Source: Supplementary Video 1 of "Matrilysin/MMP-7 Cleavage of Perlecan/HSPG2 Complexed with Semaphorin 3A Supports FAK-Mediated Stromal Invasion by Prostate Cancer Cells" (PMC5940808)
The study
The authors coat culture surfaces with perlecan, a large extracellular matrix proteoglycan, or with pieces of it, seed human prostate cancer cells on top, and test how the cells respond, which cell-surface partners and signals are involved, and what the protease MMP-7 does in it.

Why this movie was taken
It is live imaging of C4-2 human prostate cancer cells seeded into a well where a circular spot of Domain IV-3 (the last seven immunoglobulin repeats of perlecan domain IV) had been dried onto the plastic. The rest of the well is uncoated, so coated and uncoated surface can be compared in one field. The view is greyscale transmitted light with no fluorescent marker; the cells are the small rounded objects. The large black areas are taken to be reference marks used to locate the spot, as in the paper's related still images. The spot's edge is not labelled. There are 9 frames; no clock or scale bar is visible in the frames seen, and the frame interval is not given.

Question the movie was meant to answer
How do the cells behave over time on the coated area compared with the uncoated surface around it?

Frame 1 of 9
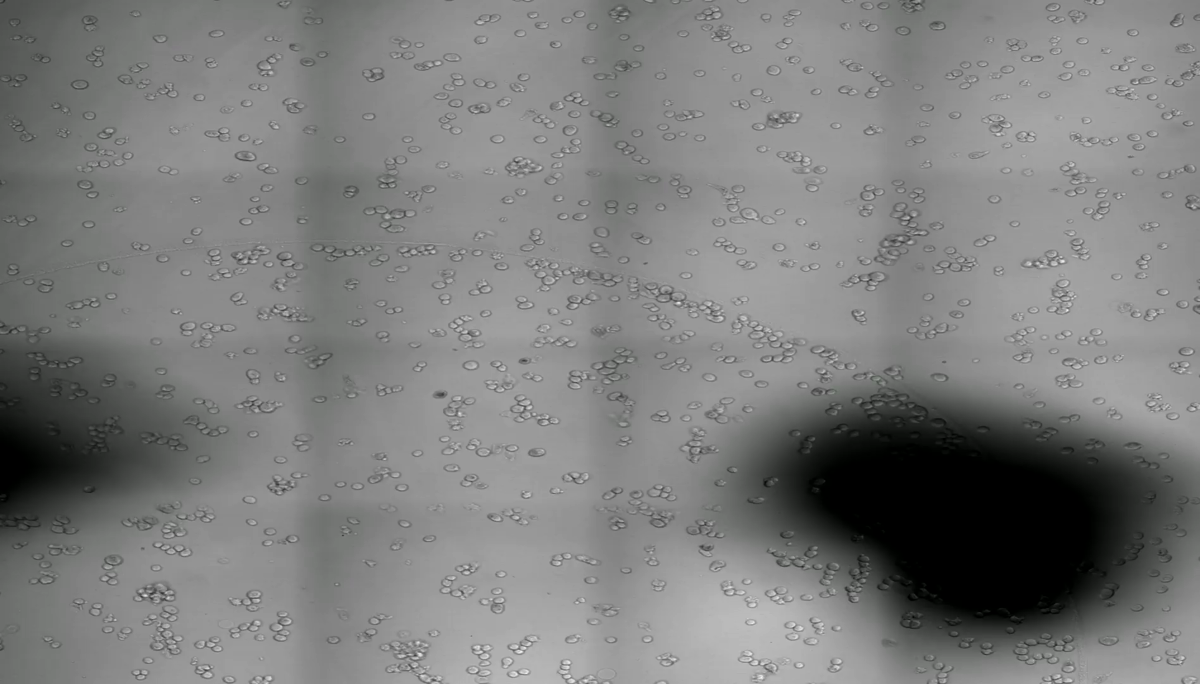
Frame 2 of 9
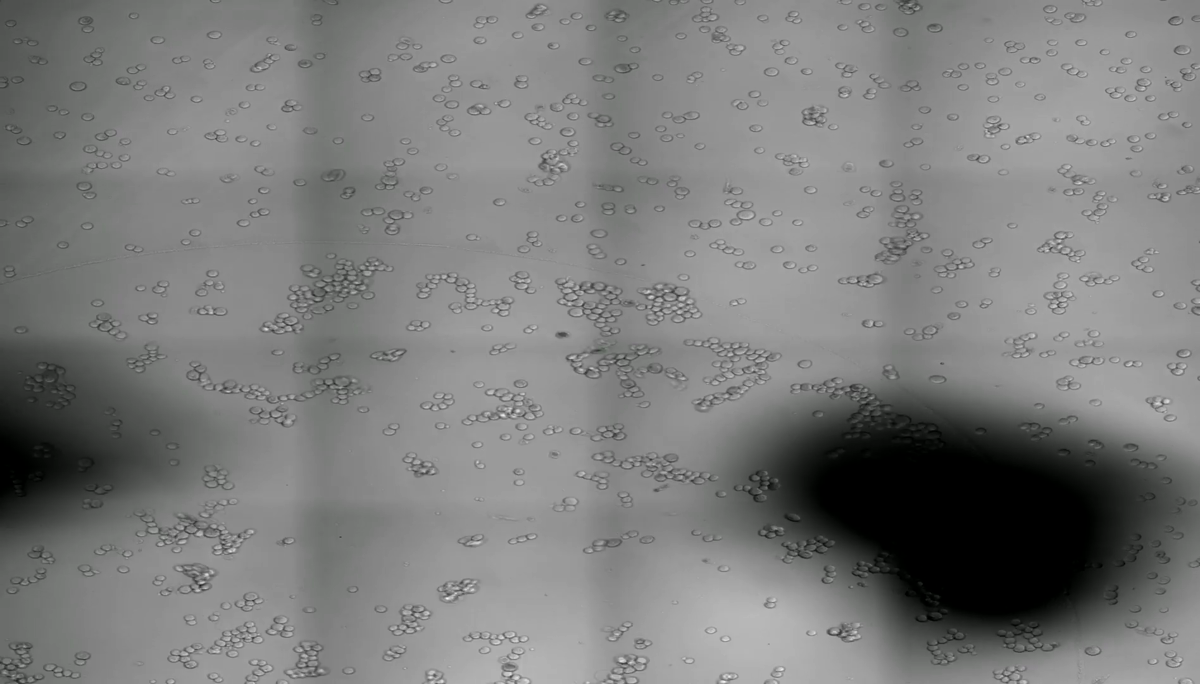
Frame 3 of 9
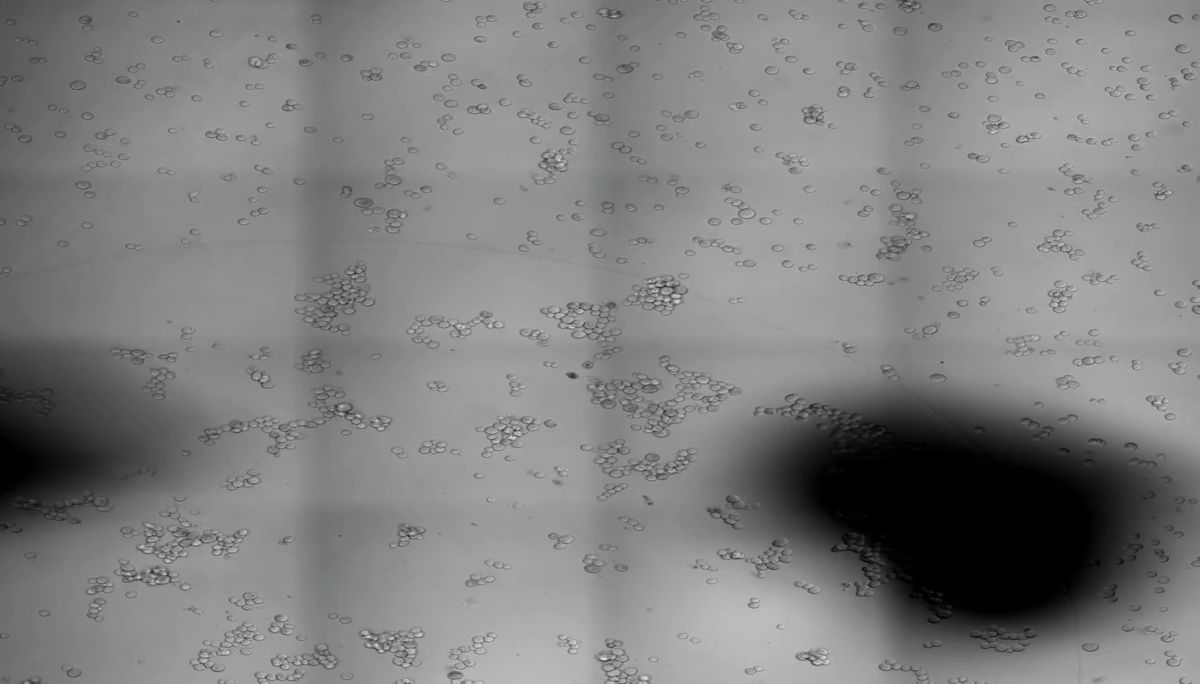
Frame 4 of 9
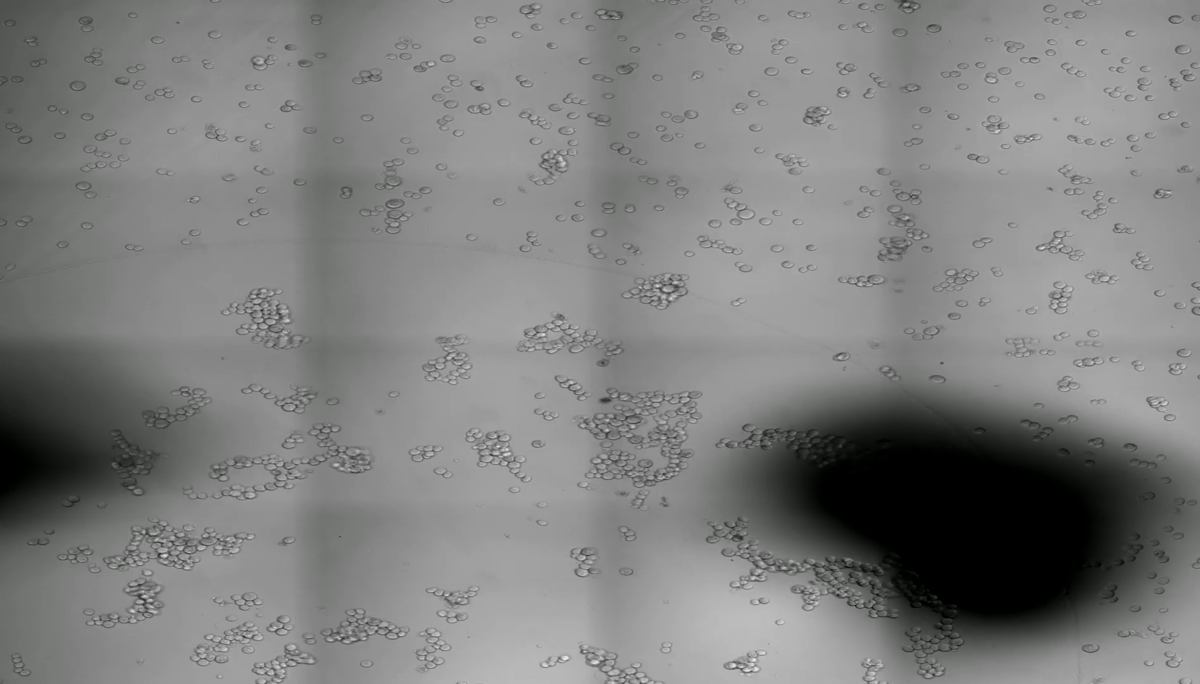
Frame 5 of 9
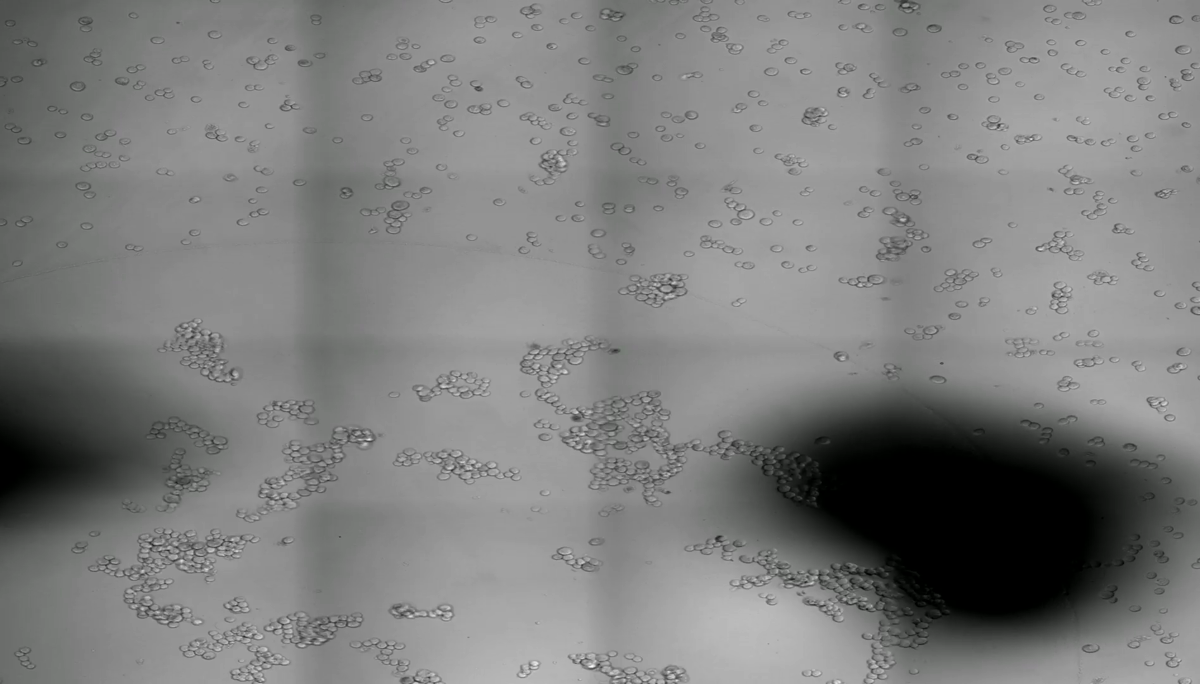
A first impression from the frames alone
Cells empty the rim zone and aggregates end further inside the spot: net inward transport in addition to clustering. Seen: the zone just inside the arc starts as the most crowded place in the field. It is nearly cell-free by frames 4-5 and wide and bare by frames 7-9, while the left column, central network and broad sheet beside the large mark all end further from the arc. Random collision and sticking alone would leave clusters spread over the coating, including near the rim. Inference: there is a directional component. Candidates are a gradient of adhesiveness in the dried spot, slow fluid flow or plate motion carrying unanchored groups, or contractile pulling within networks. The background predicts a coated/uncoated difference but not a direction.

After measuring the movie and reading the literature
Loose cell clumps drift inward from spot's rim
In one movie of a dried spot of a perlecan fragment, prostate cancer cells first crowd just inside part of the spot's edge, then clump and shift inward as loose rafts until most of the visible rim is bare for about half a millimetre, while cells outside mostly stay put; what moves the rafts was not tested.

The first reader's observation holds, in one movie of one spot seen roughly in its upper half. What drives it was not tested: there are no beads, no neutral spot filmed live, and no second movie.

The movie is a square tile mosaic stretched sideways about 1.75-fold, so the visible arc is an ellipse on screen (fit within ~2 px). After correction, cells cover 62 % of the strip 36-72 um inside the arc in frame 1, about three to five times the coverage just outside. By frame 3 the strip is at 5 %, mainly one clump stuck across the line. Deeper strips fill and then empty in turn, and the trailing edge moves from 55 to 570 um. Four of five visible rim sectors clear by 585-688 um; the clump holds the fifth. The early crowding is strong at the upper right and weak at the upper left.

This is not stage drift. From frame 3 on, 81-89 % of outside cells stay in place per step, against 2-4 % inside. Anchored versus unanchored is the main contrast, as the authors report.

There is net inward displacement beyond clumping. Of 15 hand-matched groups, 13 end nearer the centre (p=0.007), though three of these by less than 50 um. In-place merging and randomly wandering sticky rafts both leave at least a third of the cells in the outer 538 um; the movie leaves 3 %. Against full confidence, inside object counts fall from 306 to 113, through overlap, exit at the bottom edge or loss.

Direction is mixed. A common leftward drift and a centripetal term are both supported. Yet left of centre only 2 of 7 groups move sideways toward the centre, sideways convergence is not significant (p=0.10), and down and inward cannot be separated in half a spot. Rafts average about 90 um per step, too fast for crawling at either plausible interval; the legend's 10 minutes and 4.5 hours disagree with nine frames. I favour passive carriage of unanchored rafts (about 55 %), with network contraction the main rival (about 28 %).

The paper describes clustering, failure to attach and, at 72 hours, an empty spot with a ring outside, called repulsion. I found no mention of inward movement. Its 24-hour stills do not all show a wide bare band (5B does not). Passive gathering of unattached cells in round wells is known (PMC6679401). What is left as new is modest: here the rim clears by rafts shifting inward, so this cleared band is not evidence of cells fleeing outward. Whether the 72-hour emptiness reflects lost rafts is inference.

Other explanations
RIVAL 1, contractile compaction or dewetting: networks shorten and pull off the rim. ~28 %. FOR: networks join and thicken; 4 of 5 rim sectors retreat by similar amounts; a centripetal term fits. AGAINST: a small isolated group also moved 314 um inward (G12, 1 group); pure compaction should keep the mass centre, whereas mean depth rose ~290 um (but the field is open below). Mechanism untested.
RIVAL 2, adhesion or cue gradient within the spot. ~7 %. FOR: a rim line is visible and drying can concentrate protein there. AGAINST: fast, cells stay round; no protein map, so untested.
RIVAL 3, random collision, wandering and sticking only. ~3 %. AGAINST: both nulls.
RIVAL 4, loss or lift-off of rim cells rather than transport. ~6 % as main cause here. FOR: inside object count falls 306 to 113; Fig 3D spot is empty at 72 h. AGAINST: coverage rises deeper as it falls at the rim and groups are followed inward.
RIVAL 5, stage drift, focus or stretch artefact. <1 %. AGAINST: outside cells are fixed and the clearing survives aspect correction.

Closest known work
NEAREST: PMC5940808 (source, opened): same movie; reports clustering, no attachment, and a cleared spot at 72 h. Left as new: in this one movie the rim clears by net inward shift of rafts, which the paper does not mention and frames as repulsion.
PMC6679401 (passages opened): secondary flow gathers unattached cells at the centre of round wells. Same: passive gathering of unattached cells. Differs: whole well at seeding, not a non-adhesive spot in an adherent field.
PMC4223027 (passages opened): LNCaP cells aggregate and attach weakly on collagen IV and dislodge as a sheet when scratched. Differs: no spot, rim or direction.
PMC8004947 (passages opened): same group, C4-2 microtumours with perlecan/Dm IV-3. Differs: dispersal, no spot-edge transport.
PMC11285874 (search abstract only): flows in adherent aggregates on micropatterns.

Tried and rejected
Circle fit in raw pixels rejected (residuals to 32 px) for an ellipse. Patch-correlation velocity gave few valid inside vectors because rafts deform and rotate; those few were mixed in direction in some steps (4 to 5: 3 of 10 inward). Groups were therefore matched by hand. The first track set showed sideways convergence (rho -0.56 over 27 non-independent steps) but omitted some left-hand groups; adding them gave p=0.10, so sideways convergence is not claimed. One inside object passed the frame 5-to-9 static test; too few to serve as a bead. The random-raft null uses an idealised full disc and assumed link distances. Searches for dewetting, coffee-ring and micropattern retreat found no match.

